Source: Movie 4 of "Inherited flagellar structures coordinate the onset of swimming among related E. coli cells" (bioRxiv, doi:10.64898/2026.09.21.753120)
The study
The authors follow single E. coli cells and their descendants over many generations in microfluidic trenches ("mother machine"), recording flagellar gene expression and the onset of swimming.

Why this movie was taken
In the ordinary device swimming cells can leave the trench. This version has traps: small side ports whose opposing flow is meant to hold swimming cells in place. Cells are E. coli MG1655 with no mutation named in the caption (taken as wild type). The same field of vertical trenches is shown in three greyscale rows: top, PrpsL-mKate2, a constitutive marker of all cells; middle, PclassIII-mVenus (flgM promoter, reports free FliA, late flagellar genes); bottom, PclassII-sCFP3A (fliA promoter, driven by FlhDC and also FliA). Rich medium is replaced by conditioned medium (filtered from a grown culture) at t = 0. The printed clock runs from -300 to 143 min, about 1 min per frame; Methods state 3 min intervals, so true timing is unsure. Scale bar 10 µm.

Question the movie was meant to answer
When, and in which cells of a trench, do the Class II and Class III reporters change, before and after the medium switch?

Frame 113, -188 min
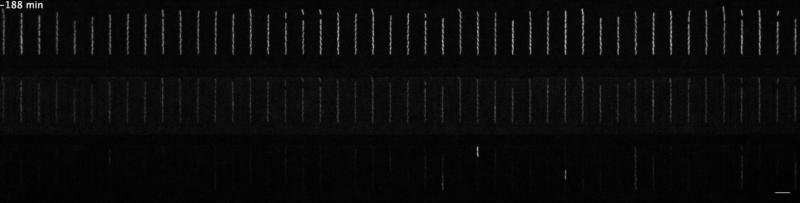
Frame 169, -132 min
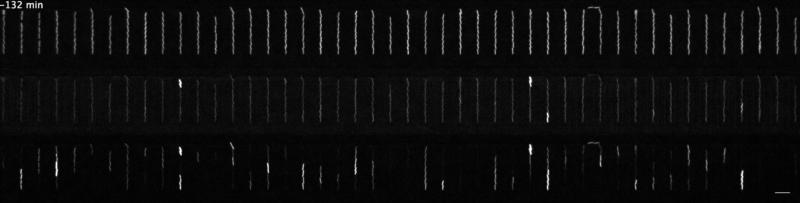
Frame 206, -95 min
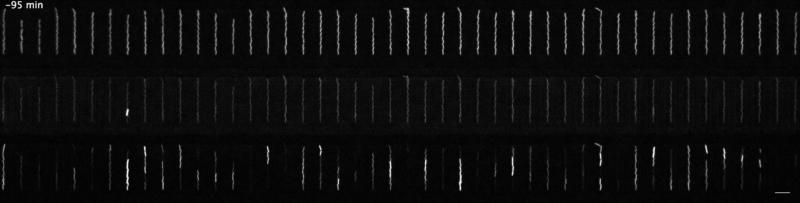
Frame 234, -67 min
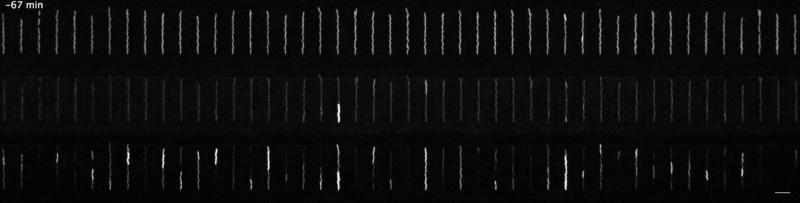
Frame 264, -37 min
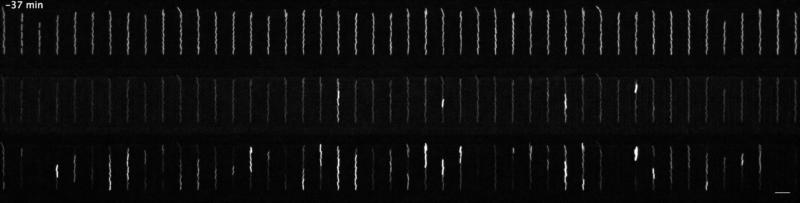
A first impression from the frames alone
The physiological switch falls near printed -200 min and nothing happens at printed zero. Growth slows from about 7 to about 10 frames per doubling, and PrpsL and basal PclassIII rise near frame 101. Class II spreads from about 25 frames later. Growth and Class II frequency are the same on both sides of the printed zero. At the 3 min interval in Methods, frame 101 is 300 min after the start. The clock therefore probably counts frames, and every latency read from it would be about threefold too short and offset. An unintended change before the switch is the alternative.

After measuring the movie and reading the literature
Movie 4's printed clock is very probably wrong
In Movie 4 all 44 measured trenches slow their growth at frame 101 and none shows a new switch at the printed zero, which is what is expected if the clock was stamped in 1-minute instead of 3-minute steps, so that the real medium change sits at printed -200 min.

No acquisition timestamps or valve logs were available, so the cause below is inferred; the timing of the cells' response is measured.

Cells moved from rich to used medium should slow at once and turn on flagellar genes later. Movie 4 shows that order, but not where its clock says. Growth was read from how fast cells are pushed along each trench, which does not depend on brightness. It slows in 44 of 44 trenches at frame 101, and basal Class III and the constitutive marker rise in 44 of 44. The break falls at frame 101 in the central 95% of bootstraps. Class II spreads later, from about frame 133, half-way at 153, and is up in 41 of 44 trenches by frames 161-200. At the printed zero, frame 301, growth is unchanged: 19 trenches slower, 11 equal, 14 faster.

Two small signals speak against a perfectly quiet zero. Class II falls in 30 of 44 trenches after 301 (p 0.02), and the constitutive marker drifts up over 100 frames (28 of 44, p 0.03). The fall is in the wrong direction for induction and is already present at frame 291; similar p values occur at 10-20% of placebo times.

The same method finds a real switch: in Movie 3, 109 of 112 trenches slow at its printed zero. Movie 2 has almost no time before zero and shows no clear step. Movie 9 could not be tracked.

The simplest account is a stamping slip. Methods give 3 or 6 min per image. The other five movies opened step 3 or 6 min; Movie 4 steps 1. Starting at -300 with 3-min steps, zero falls on frame 101. At 1 min per frame cells would double in 8 min, which E. coli cannot do (established knowledge). At 3 min they double in 24, then 31 min, near the paper's own values (Fig 4F; the second just below its band). The trap traces in Fig S3 also fit, although they start at -85 min, not -300.

The main rival is an unlogged change at frame 101 followed by an ineffective one at 301. A jump in column height near frame 111 allows it, but the exact coincidence with the predicted frame makes it unlikely, about 5%.

If the slip is right, true minutes = 3 x printed + 600, and intervals read from the clock are three times too short. The figures I looked at agree with corrected time, so the paper's conclusions seem untouched (inference). An immediate slowing on spent medium is known (PMC9719910). This is an erratum for one movie, not new biology.

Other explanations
(1) 3 min frames, a real change of medium at frame 301, and an unlogged change at frame 101 (depletion, bottle or pump swap): about 5%. For: the column height jump near frame 111 suggests a flow change; Class II falls in 30 of 44 trenches around 301. Against: needs an exact coincidence with the frame predicted by the stamp error; the Class II dip starts earlier; growth does not respond at 301, whereas 109 of 112 trenches respond in Movie 3 at its zero. (2) 1 min frames and zero correct: under 1%, since the doubling times are not possible. (3) Optical artefact (focus, lamp, gain, splice): under 1%; growth velocity does not depend on brightness and the backgrounds are continuous. (4) Slow adaptation to the device: under 1%; all 44 trenches break together.

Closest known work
Nearest opened: PMC9719910: E. coli in a flow cell slow almost at once when switched from fresh to spent LB. Same: immediate growth response to the medium, fresh doubling about 23-28 min. Differs: their spent medium nearly stops growth, no trenches, no flagellar reporters. PMC5938360 (opened in passages): confinement lengthens doubling times in mother machines; no medium switch. Source preprint (opened): the switch and responses themselves. Abstract only: PMC11836070 (growth dependence of E. coli flagellar expression called well known) and PMC5259725 (chemostats of RP437, more flagella with faster growth, the opposite direction). What is left as new is only the clock correction for one movie.

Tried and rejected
Lateral wiggle gave undefined values and width was uninformative. Movie 9 growth tracking failed because fixed structure in the trench dominates. Hinge fits put the red and Class III onset at frame 94; this goes against frame 101, but a single straight slope through a sigmoid starts early, and threshold onsets are 103 and 108. A search for a medium background step found none at either time, so it does not date the switch. Movie 2 shows gradual slowing with no clear step at its zero.

